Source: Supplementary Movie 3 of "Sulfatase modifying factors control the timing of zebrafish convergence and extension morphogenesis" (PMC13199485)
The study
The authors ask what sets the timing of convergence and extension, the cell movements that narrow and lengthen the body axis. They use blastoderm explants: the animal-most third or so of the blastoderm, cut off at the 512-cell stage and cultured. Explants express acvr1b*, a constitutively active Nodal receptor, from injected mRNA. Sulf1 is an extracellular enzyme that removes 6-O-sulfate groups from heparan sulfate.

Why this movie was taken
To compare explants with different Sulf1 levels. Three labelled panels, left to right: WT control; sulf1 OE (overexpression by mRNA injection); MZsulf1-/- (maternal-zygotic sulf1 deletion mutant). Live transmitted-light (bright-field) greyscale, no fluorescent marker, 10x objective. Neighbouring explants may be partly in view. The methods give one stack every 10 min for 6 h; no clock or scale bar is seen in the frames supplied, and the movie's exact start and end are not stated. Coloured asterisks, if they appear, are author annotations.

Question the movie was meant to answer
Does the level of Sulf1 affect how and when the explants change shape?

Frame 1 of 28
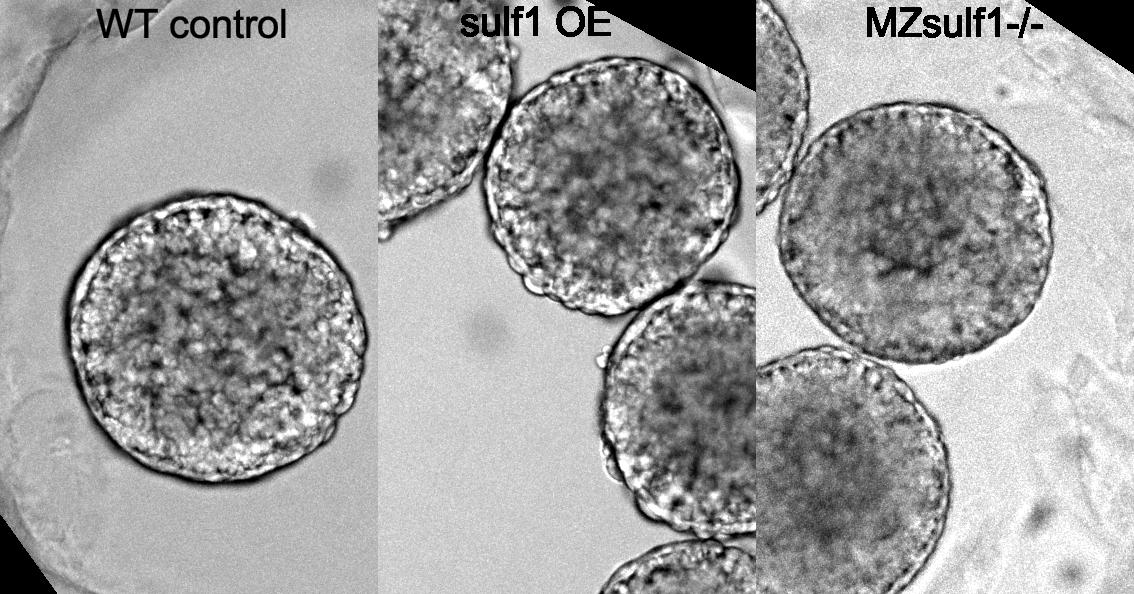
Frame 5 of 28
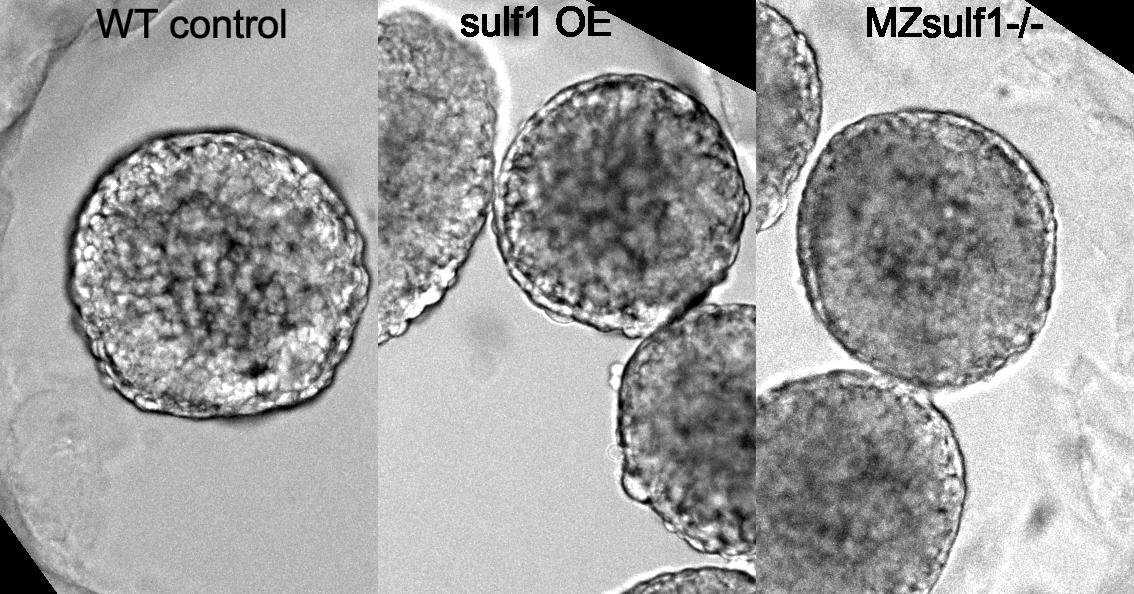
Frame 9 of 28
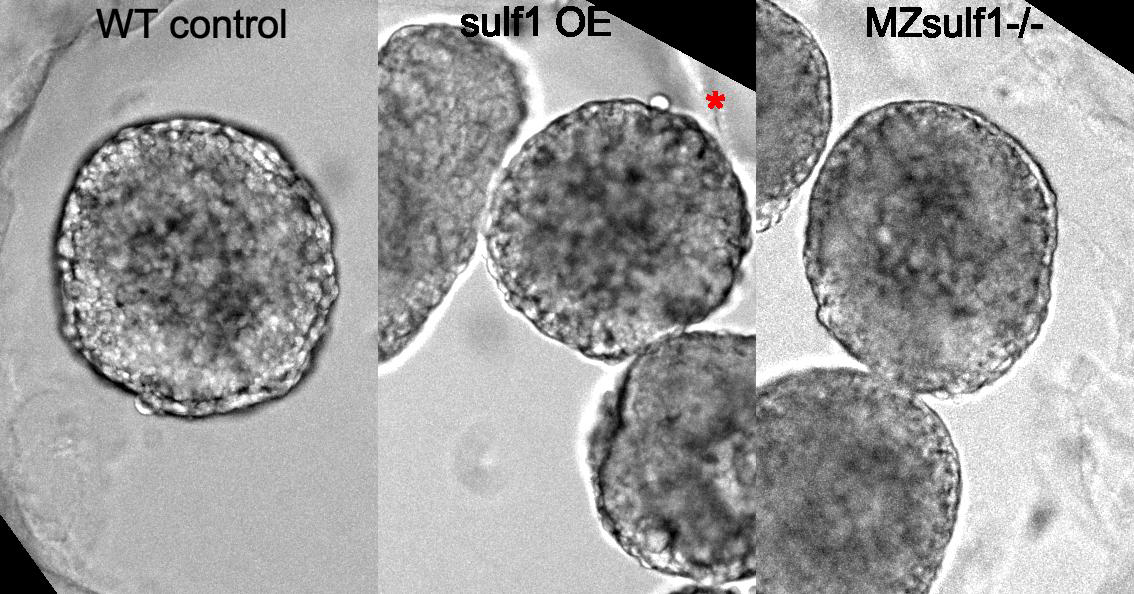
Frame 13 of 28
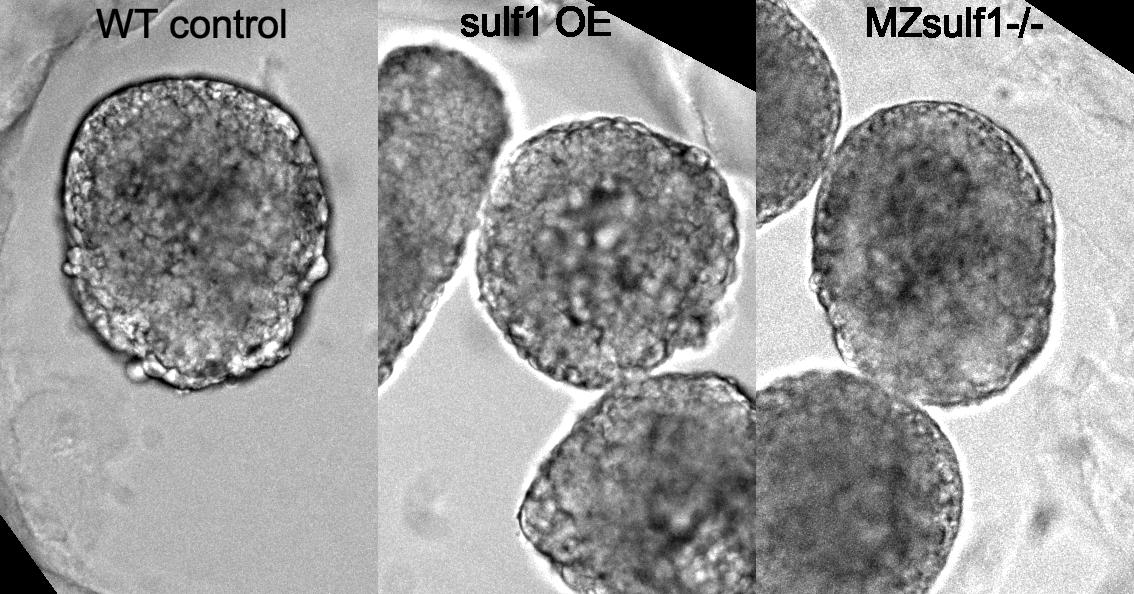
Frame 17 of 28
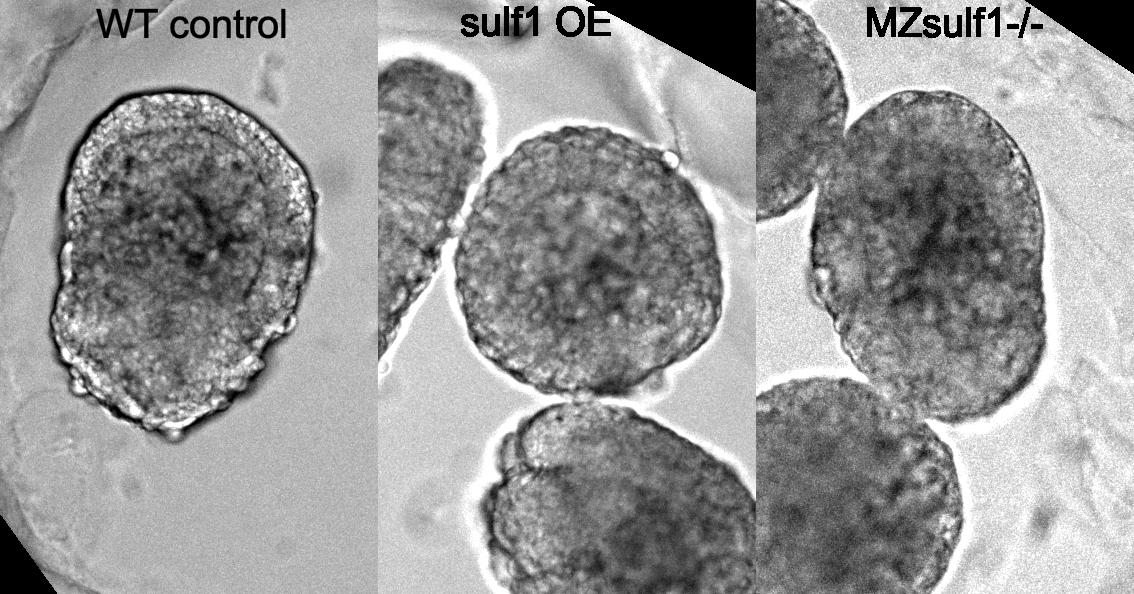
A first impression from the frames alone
Loose or creased surface appears to mark the future extending pole before the axis is visible. Seen: in the main OE explant, loose cells and a dark crease sit on one flank from about frame 10, reach the contact pole by frame 17, and a dark patch lies on the cone that lengthens in frames 20 to 25. The lower OE neighbour sheds or displays rounded cells on one flank in frames 1 to 7, creases there in frames 8 to 10 and makes a pointed tip on that side in frames 11 to 13. Single protruding WT cells in frames 10 to 16 flank the end that later tapers. Inference: the pole may be inherited from the healed cut, where enveloping layer cover is missing or weak, or from an early site of cell internalisation. If so, healing geometry could help set the axis and onset alongside Sulf1. Rolling makes continuity of the patch uncertain.

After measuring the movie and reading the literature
Ragged surface patch inconsistently foreshadows explant's growing end
In two of eight zebrafish tissue balls a ragged patch or loose cells appeared well before lengthening and ended up beside the growing end, but one of the two patches began against a neighbouring ball, another ball had its loose cells on the opposite side, and the overall link is not statistically clear.

An explant starts as a ball and must pick one side to extend. The reader proposed that loose cells or a crease show that side early, perhaps because the cut healed there.

The needed tests come first. Whether a healed cut is involved cannot be tested: nothing marks the cut, the covering layer or mesoderm. Whether early roughness predicts the tip can be tested, and the answer is unclear. Across eight explants the bias is not significant (p 0.058 after rotation correction, 6 of 8 rougher near the tip), and protrusion medians lie within 60 degrees of the tip in only 3 of 8. sumf1 OE is nearly opposite, at 146 degrees. In the main sulf1 OE explant, corrected roughness in frames 1-8 points away from the tip.

What is seen is narrower. In the main sulf1 OE explant a dark patch is visible from about frames 4-6, stays near 40-55 degrees through frame 15 and reaches about 106 degrees by frame 22, while rim texture turns the same way. Tracking is weak in frames 12-14 and 16-17, so continuity is probable, not proven. The outline stays round until frame 18. The patch ends on the cone's flank, not its tip. During frames 1-8 its sector presses against a neighbour, so it may be a contact mark.

MZsumf2-/- is the only measured case clear of contact: round cells on a free surface in frame 1 remain beside the tip at frame 28, though its uncorrected protrusion median is no better than chance. WT cells appear about when the outline starts to lengthen and may follow onset. The lower OE neighbour loosens, creases and points on its left, then clefts and smooths as it lengthens that way, but it is cropped and unmeasured.

The claim kept is therefore 2 of 8 explants, 1 of 8 without contact. Contact, mesendoderm blebbing, cut healing and chance all remain possible. No evidence links healing to onset time.

The source figures that show explants (Figs 1, 3, 4, 6; Supplementary Figs 5, 8, 9) report shape and onset, not surface landmarks. The nearest work, Schauer and colleagues, placed Nodal activity at the wounding site, with mesendoderm in the extension; mesendoderm blebbing before ingression is published, and pescoid reaggregates caution against requiring a scar. Only a visible landmark in acvr1b* explants would be new, at 12%. Marked cuts in singly cultured explants would decide.

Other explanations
1. Neighbour contact disturbs the surface, and separation exposes it. For: the sulf1 OE patch lies in the former contact sector; MZsumf1-/- has cells strung between touching explants. Against: isolated WT and the free lower-left side of MZsumf2-/- have such cells without contact there. About 45% as main cause in the main OE explant.
2. Onset effect, not predictor: mesendoderm blebs as it begins to move. For: WT cells accompany rising aspect ratio; blebbing of ingressing mesendoderm is published. Against: the OE patch leads elongation by about 13 frames; MZsumf2 cells are there in frame 1. About 30%.
3. Chance and retrospective choice: loose cells occur in many places and those at the pole get noticed. For: group tests not significant, 3 of 8 medians <=60, sumf1 OE opposed. Against: visible persistence in two explants. About 45% for the general rule.
4. Optical overlap or defocus. For: projection overlap before f9, bright halos later. Against: patch remains after separation at f10 and travels. About 10%.
These are not mutually exclusive.

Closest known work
NEAREST: PMC7190352 (Schauer 2020, opened at passages). Same: blastoderm explants round up then extend; nuclear pSMAD2/3 is near the wounding site, the former margin, and mesendoderm genes are in or next to the extension. Differs: endogenous Nodal and marginal factors, not the animal third with injected acvr1b*; passages read do not use loose cells as a predictor. Left as new: only a visible early surface landmark in acvr1b* explants, in 2 of 8.
PMC7416079 (pescoids, opened): protrusion from one pole with Nodal activity; polarised expression tested after dissociation and reaggregation, a caution against requiring a scar.
PMC7250581 (opened): ndr2 animal explants extend, mesoderm markers nearly always at one end; brief healing; no scar map found.
PMC10911127 (opened): Nodal restricts BMP at the mesendoderm site; no scar map found.
PMC12273642 (opened): mesendoderm blebbing precedes ingression in embryos, not explant poles.

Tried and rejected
Texture segmentation with watershed failed at contacts; replaced by radial boundary tracing, usable to about frame 22. Outer-band texture was dominated by contacts; its contact mask also removes halos and some loose cells. Rotation-corrected prediction test run on review: it did not strengthen the claim (p 0.055 to 0.058; 7 of 8 to 6 of 8) and reversed the early near-far difference in sulf1 OE, although it improved MZsumf2 (direction 75 to 42 deg; protrusion median 82 to 68). The protrusion tally flags the visible WT and MZsumf2 cells but also false objects. Tests that cannot be run here: cut-edge marking, enveloping-layer and mesoderm reporters, singly cultured explants, rolling out of plane. Literature searches found no paper mapping loose cells to the pole.

